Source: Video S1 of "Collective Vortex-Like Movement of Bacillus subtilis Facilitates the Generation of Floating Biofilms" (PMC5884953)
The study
The authors grow B. subtilis NCIB 3610 in standing liquid cultures, where it can make a pellicle, a floating mat of bacteria at the water-air interface. They ask what flagellar motility, chemotaxis, extracellular matrix and chemical signalling do in this process.

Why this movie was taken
It compares the wild type with motility and chemotaxis mutants from above. Five wells of a 48-well plate are shown in a row, labelled left to right: WT; Δhag (lacks flagellin, the filament subunit); ΔmotAB (lacks the motor proteins that rotate the flagellum); ΔcheA and ΔcheY (each lacks one part of the chemotaxis two-component system). Cultures were in the biofilm-inducing medium MSgg, unshaken, at room temperature. These are ordinary camera photographs with no fluorescent marker. One image every 15 min for 50 h, played at 10 frames per second; the clock at top right reads in hours (00.25 to 50.00). Scale bar 2 mm.

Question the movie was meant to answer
How does the appearance of each culture, seen from above, change over time, and do the strains differ?

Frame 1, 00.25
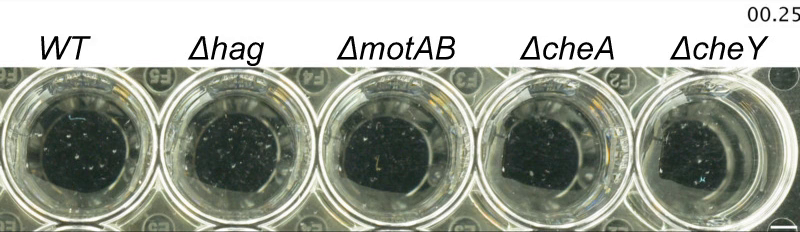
Each well holds a still culture of *B. subtilis* in which respiration should soon set oxygen against depth: cells consume oxygen throughout the liquid, while air resupplies it only at the surface. In other work, swimming cells gather near that surface, and some then switch off motility, chain together and secrete exopolysaccharide and TasA fibres, with BslA as a water-repellent coat, building a pellicle that keeps its members at the oxygen.

The mutants take the journey apart. Δhag cells have no flagellar filament; ΔmotAB cells build filaments but cannot turn them. Without CheA, the receptor-coupled kinase, or CheY, the regulator it phosphorylates, flagella still rotate but cells cannot bias their swimming up a gradient; in *B. subtilis* CheY-P promotes smooth runs, so both mutants should mostly tumble. None of these deletions removes matrix genes, so the comparison asks whether reaching the surface needs propulsion, steering, or merely growth and drift.

At 0.25 h all five cultures are still sparse. The dark background shows through clear medium, with neither the cloudiness of dense cells nor a film at the surface. The scattered bright specks occur in every well and are probably not biofilm this early. The strains therefore start out indistinguishable in growth.

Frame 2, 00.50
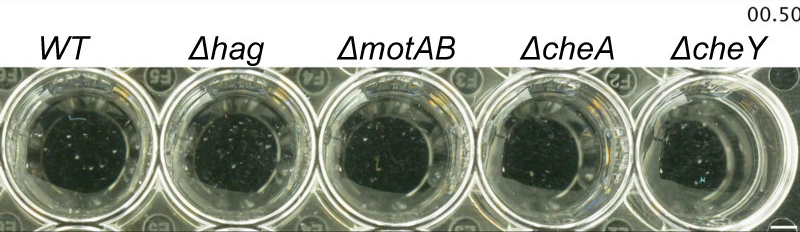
None of the five cultures changes visibly in these 15 minutes: the medium stays clear over the dark background, and no film appears at the air-liquid interface. That fits the cells' pace. At room temperature in minimal MSgg, *B. subtilis* probably needs well over an hour to double, so each population can have grown only slightly and is still too sparse to scatter much light. Respiration is probably also too weak so far to draw oxygen down steeply with depth, which would leave chemotactic cells little gradient to follow.

Swimming may already separate the wild type and the *che* mutants from Δ*hag* and Δ*motAB* at the scale of single cells, but photographs of whole wells cannot resolve it. The bright specks keep their places in every well, which supports the earlier reading that they are not growing biofilm.

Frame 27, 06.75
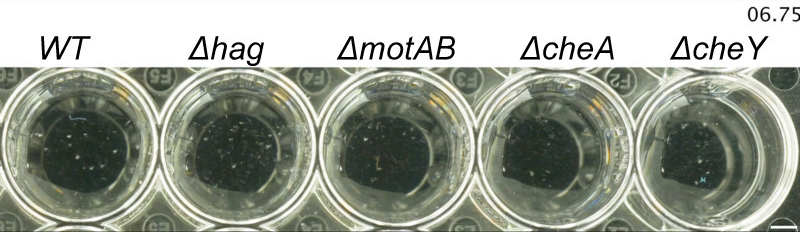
All five cultures are only now crossing the density at which cells begin to scatter visible light. The dark background keeps its sharp outline, but from about 5-6 h it pales very slightly and evenly in every well, by much the same amount in each, and no film dulls the surface. The preceding hours were probably not idle: cells were finishing their lag after transfer into MSgg and dividing slowly at room temperature. Because growth is exponential, several doublings can pass unseen before the last few add a faint haze.

The haze is even, so swimming has not yet gathered wild-type cells into a visible layer. A sparse population probably still respires too little to draw oxygen down steeply with depth, so the wild type would gain little from steering and Δ*cheA* and Δ*cheY* would lose little by lacking it. The near-equal start suggests that none of the mutants begins with a large growth defect, but says nothing yet about whether motility or chemotaxis matters once the cultures become dense.

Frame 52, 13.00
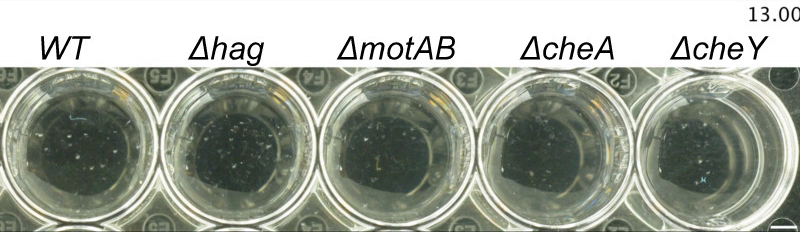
Wild-type cells are now moving their suspension about collectively. From about 8 h broad pale patches form over the dark background, and each 15 min frame shows a new arrangement, in the wild type alone. This is probably bioconvection: respiring cells deplete oxygen below, swim up toward the air, and make a top layer denser than the liquid beneath, which sinks in plumes and carries oxygen down with it. If so, the oxygen gradient is already steep enough to steer by, well before any pellicle.

The mutants show what the flow requires. Δ*motAB*, Δ*cheA* and Δ*cheY* become at least as hazy as the wild type by 13 h, yet their haze stays even; Δ*hag* stops paling at about 10 h and remains clearest. Greater density in the wild type therefore can't explain the patches, and thermal currents should also have stirred the equally cloudy mutants. Collective flow seems to need both rotating flagella and chemotactic signalling, as in another study where motility and chemotaxis mutants lacked the wild type's moving streaks (PMC6499031). No strain has yet formed a visible film.

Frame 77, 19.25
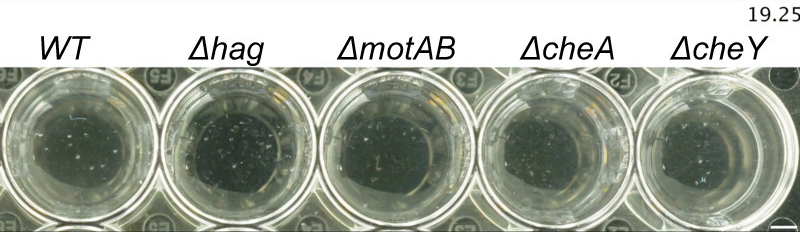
The swimming strains now appear to be changing the liquid's surface itself. Between about 13 and 15 h the ring of refracted light around the wild-type well rearranges, although the plate does not move; similar changes develop more slowly in Δ*cheA* and Δ*cheY*, while Δ*hag* and Δ*motAB* barely change. The likeliest reason is a flatter meniscus. In other *B. subtilis* cultures the meniscus flattens abruptly before the pellicle forms, a change attributed to surfactin lowering surface tension (PMC6499031). A thin layer of cells at the rim could also alter the refraction.

The wild type's bold moving patches persist to about 13.75 h, then weaken, returning briefly near 17 h. Its haze keeps thickening, but not ahead of the others: Δ*cheA* and Δ*cheY* are as cloudy or slightly cloudier through this interval. Unsteered swimmers are therefore growing well. With no folds or opaque sheet, I wouldn't call any layer a pellicle yet.

Δ*motAB* stops paling by about 16 h and Δ*hag* stays flat and clearest. A shared lack of propulsion fits their plateau, but not the difference between them.

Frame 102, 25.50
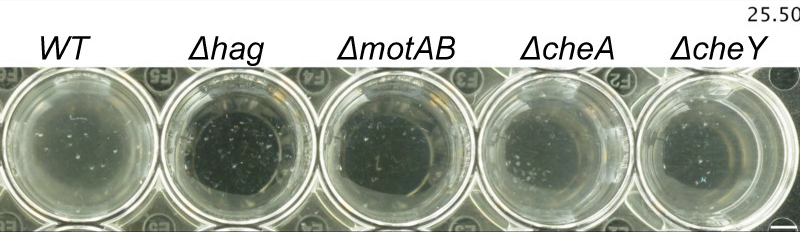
The wild type is now probably building a layer near the air. It becomes the cloudiest culture at about 21 h, overtaking the *che* mutants, and the once sharp edge of the dark background blurs gradually from about 20 h to 25.5 h. Faint patches still drift through it, so some cells are probably still swimming together. A companion side view of the same strains shows a pale zone thickening just under the wild type's surface over these hours, which supports cells gathering there rather than merely clouding the whole depth. They may be starting to bind one another with exopolysaccharide and TasA, but there are no folds or opaque sheet to show it.

Δ*cheA* and Δ*cheY* also pale steadily and trail only modestly. In Δ*cheA*, pale spots near one side become more conspicuous from about 20 h, perhaps small cell clusters or condensation.

Δ*motAB* and especially Δ*hag* hardly change from above. In the side view their liquid is nevertheless at least as cloudy as the wild type's, so these cultures have grown; what they seem to lack is cells at the surface.

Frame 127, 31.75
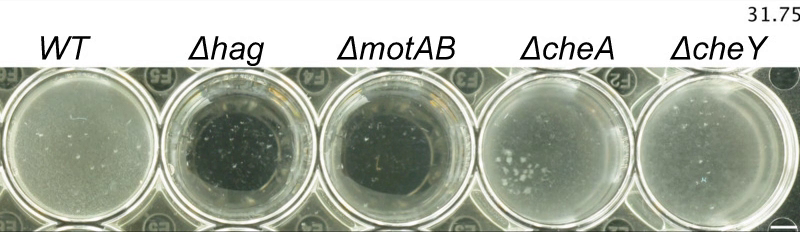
The wild type now probably has a young pellicle. Its haze brightens fastest from about 29.5 h, hiding the background's edge, and over the last hour or so a fine grain spreads across the well. Freely suspended cells should look smooth, so the grain suggests chains and clusters held together by matrix at the air interface, still without folds.

Δ*cheY* and Δ*cheA* follow, trailing the wild type by roughly two hours or a little more. Δ*cheY* overtakes Δ*cheA* at about 30 h, so the order of these two is not a stable difference. Unsteered swimming seems enough to spread cells upward, where those near oxygen can keep dividing; steering mainly saves time. The pale spots in Δ*cheA* enlarge in place, as growing clusters would, but condensation droplets would too.

Δ*hag* and Δ*motAB* stay nearly clear from above. Since Δ*motAB* retains filaments, rotation appears to matter more than the filament itself. Poor growth is an unlikely explanation: in the companion side view their liquid is cloudier than the wild type's, most strongly toward the bottom. Non-swimmers probably multiply in the bulk and settle, with few reaching the air.

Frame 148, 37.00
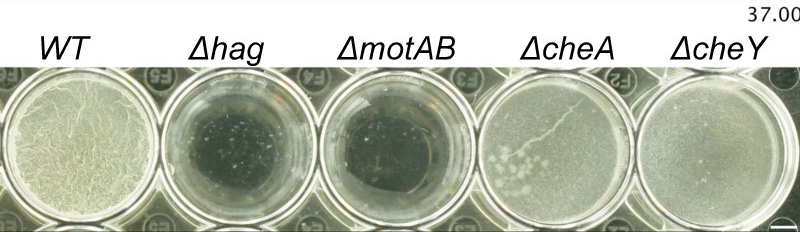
The wild type now has a true pellicle: its cells behave as one elastic sheet. Faint creases appear from about 33 h, then lengthen and sharpen into a network of folds by 37 h, while a pale band thickens along the wall. Cells are probably still dividing and secreting matrix while the wall confines the sheet, so compression builds until it buckles. In other *B. subtilis* pellicles, wrinkling needs TasA and elasticity depends strongly on exopolysaccharide (PMC9005697).

Δ*cheA* buckles quite differently. A single fold about 7 mm long, over half the well's width, appears complete between 34.25 and 34.50 h, with no gradual lengthening. The pale spots beside it shift by up to about 0.1 mm in that same step while the plate stays still, so many of them are clusters carried in the film, not condensation. Compression stored across a cohesive sheet probably released at once; a jolt could have triggered it. Δ*cheY* grows grainier without clear folds. Chemotaxis thus isn't required to build a surface film, though both mutants lag.

Δ*hag* and Δ*motAB* resume thickening after their long plateau, softening the background's edge but forming no visible film.

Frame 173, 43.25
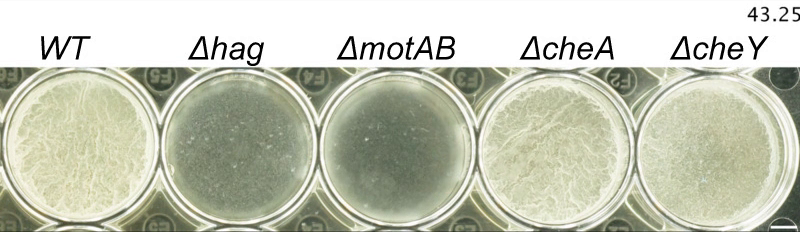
The non-swimmers are now catching up, so motility seems to speed surface colonisation rather than be strictly required. Δ*hag* thickens steadily, hiding the background's edge by about 41 h, and a fine grain covers the well by about 42 h, some ten or eleven hours after the wild type's. Δ*motAB* follows one to two hours behind; broad pale patches appear near its wall from about 39 h, before a faint grain spreads, and may be local surface colonies. Cells carried up by diffusion, convection or growth along the wall may multiply near oxygen and bind together, though without folds a cohesive film isn't proven. In the companion side view the cloudy liquid under both strains clears over these hours, so the new layer is at the surface. Δ*hag*'s earlier position as the clearest culture has reversed and says little about the filament itself.

Δ*cheA* adds folds from about 38 h and has a full network by 43.25 h, its pale clusters blending into the thickening film. Δ*cheY* becomes more opaque and begins to crease along the wall, probably as confinement compresses its sheet. The wild type keeps its main folds while they broaden, suggesting continued growth on an established pellicle.

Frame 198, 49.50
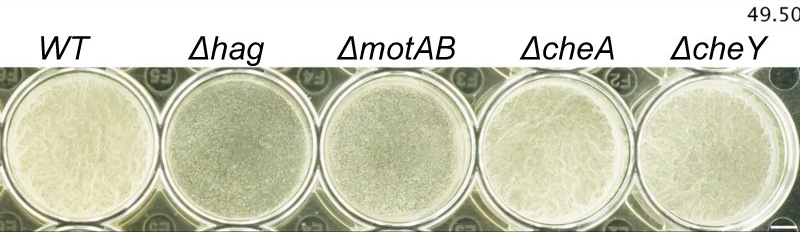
The two non-swimming strains are now building a dense layer of cell clusters at the surface, most likely early pellicles. Δ*motAB* changes most: its haze gains a fine grain by 44.25 h that coarsens across the well by 47.5 h, and it becomes slightly paler than Δ*hag*. As the layer thickens, the bright specks fade, so cells are probably accumulating above them. The order of these two strains has now reversed again, so it reveals little about having an unturned filament.

Neither folds by 49.5 h, although Δ*hag* has been grainy for about seven hours, whereas the wild type creased within two or three. Their clusters may be poorly joined, or growth and matrix production too slow to build buckling pressure. Δ*cheY* was slow to fold too, so this isn't peculiar to non-swimmers.

Δ*cheY* becomes more opaque, with faint creases reaching inward from the wall. The wild type and Δ*cheA* keep their fold networks, but these lose contrast as the sheets pale, probably because cells and matrix thicken the valleys; partial relaxation is also possible.

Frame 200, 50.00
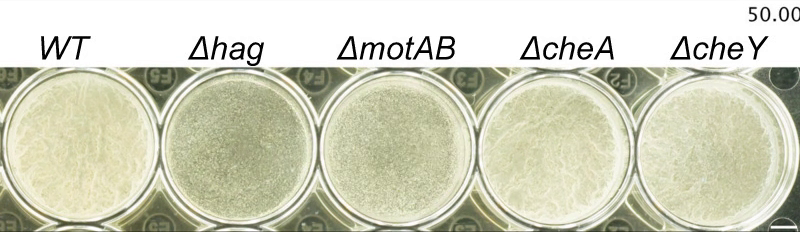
No culture visibly changes state in this last half hour. Δ*motAB* may pale very slightly, but no more than its slow thickening predicts. The wild type and Δ*cheA* keep their fold networks in place, as matrix-bound sheets would, and Δ*cheY* holds its fainter creases. Δ*hag* and Δ*motAB* stay grainy and unfolded, so by 50 h they have caught up in covering the surface but not in building a visibly wrinkled sheet.

Taken together, motility seems to set when the surface is colonised rather than whether it can be. Strains that swim without steering trailed the wild type's thickening by about two hours, those that cannot swim by roughly eleven to thirteen. Random swimming probably delivers enough founders to the oxygen-rich surface, where growth does the rest. In the companion side view the non-swimmers' liquid was cloudy long before their surface layer formed, which favours late arrival over poor growth. In another study the same kinds of mutants trailed by about 5 and 10 h (PMC6499031). With one well per strain seen from above, small rankings such as Δ*cheA* against Δ*cheY* remain unsafe.

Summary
Respiring *B. subtilis* deplete oxygen in still medium, so cells that reach the air interface can keep growing and bind into a pellicle. All five cultures began to cloud faintly and evenly at about 5-6 h. From about 8 to 13.75 h broad moving patches filled the wild type alone, although Δ*motAB*, Δ*cheA* and Δ*cheY* were as cloudy. At about 13-15 h the wild type's surface optics changed, probably as its meniscus flattened; the *che* mutants changed similarly, the non-swimmers hardly then. The wild type led in cloudiness only from about 21 h, became grainy by 31.75 h and creased from about 33 h. The creases became a fold network by 37 h, as expected of a growing, matrix-bound sheet confined by the wall.

Δ*cheA* and Δ*cheY*, which swim without steering, thickened about two hours later. Δ*cheA* gained its first long fold within 15 min, by 34.50 h, and a full network by 43.25 h; Δ*cheY* creased faintly, mainly near the wall. Δ*hag* and Δ*motAB* stopped paling at about 10 and 16 h, resumed slowly in the thirties, then became grainy from about 42 and 44 h without folding. Random swimming thus probably brings enough founders to the surface and steering shortens the wait; without swimming, slow passive transport and growth must suffice.

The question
The strains do differ. Wild type goes from clear to hazy, grainy and wrinkled; the *che* mutants follow with a delay of about two hours in surface thickening, and the non-swimmers trail by roughly eleven to thirteen. The frame at 31.75 h shows the wild type's grainy layer ahead of the *che* mutants, 37.00 h separates swimmers from non-swimmers most sharply, and 50.00 h shows that non-swimmers eventually cover the surface, unwrinkled. The movie answers the question about appearance clearly, though one well per strain makes small rankings unsafe. From above it only partly answers why, but a companion side view shows cloudy liquid under both non-swimmers long before their surface layer, which favours late arrival over poor growth. Whether these two wells would wrinkle after 50 h is not shown; in another study such mutants eventually did (PMC6499031).

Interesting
First, pale patches move through the wild type before any pellicle, while equally cloudy mutants stay even. Bioconvection, needing both rotation and steering, is the best explanation and could be mixing oxygen downward. Confidence is fairly high for collective swimming, lower for its benefit; moving streaks are likewise confined to steered swimmers in another study (PMC6499031). Oxygen sensors and velocimetry in a side view would test what the flow delivers.

Second, covering the surface and wrinkling come apart: Δ*hag* stays grainy for over seven hours without folds. Clusters may be poorly joined or compression too weak. In Δ*motAB* there is a further possibility: in other work loss of MotB activates DegU signalling (PMC3963450), and high phosphorylated DegU lowers the share of matrix-producing cells (PMC3911142). The observation is firm, the cause uncertain. Longer movies, *tapA* and *eps* reporters, film mechanics and wild-type co-culture would help.

Third, the Δ*cheA* film buckles abruptly: a fold about 7 mm long appears whole between consecutive frames, ends among the pale clusters and shifts many of them. A sheet can therefore store compression and release it at once, and clusters may guide where it yields. Confidence is high that the fold was sudden and many clusters lie in the film, low that they steer it, since one well was filmed and a jolt is possible. Faster imaging of replicate wells with fluorescently marked founders would show whether clusters predict fold positions.

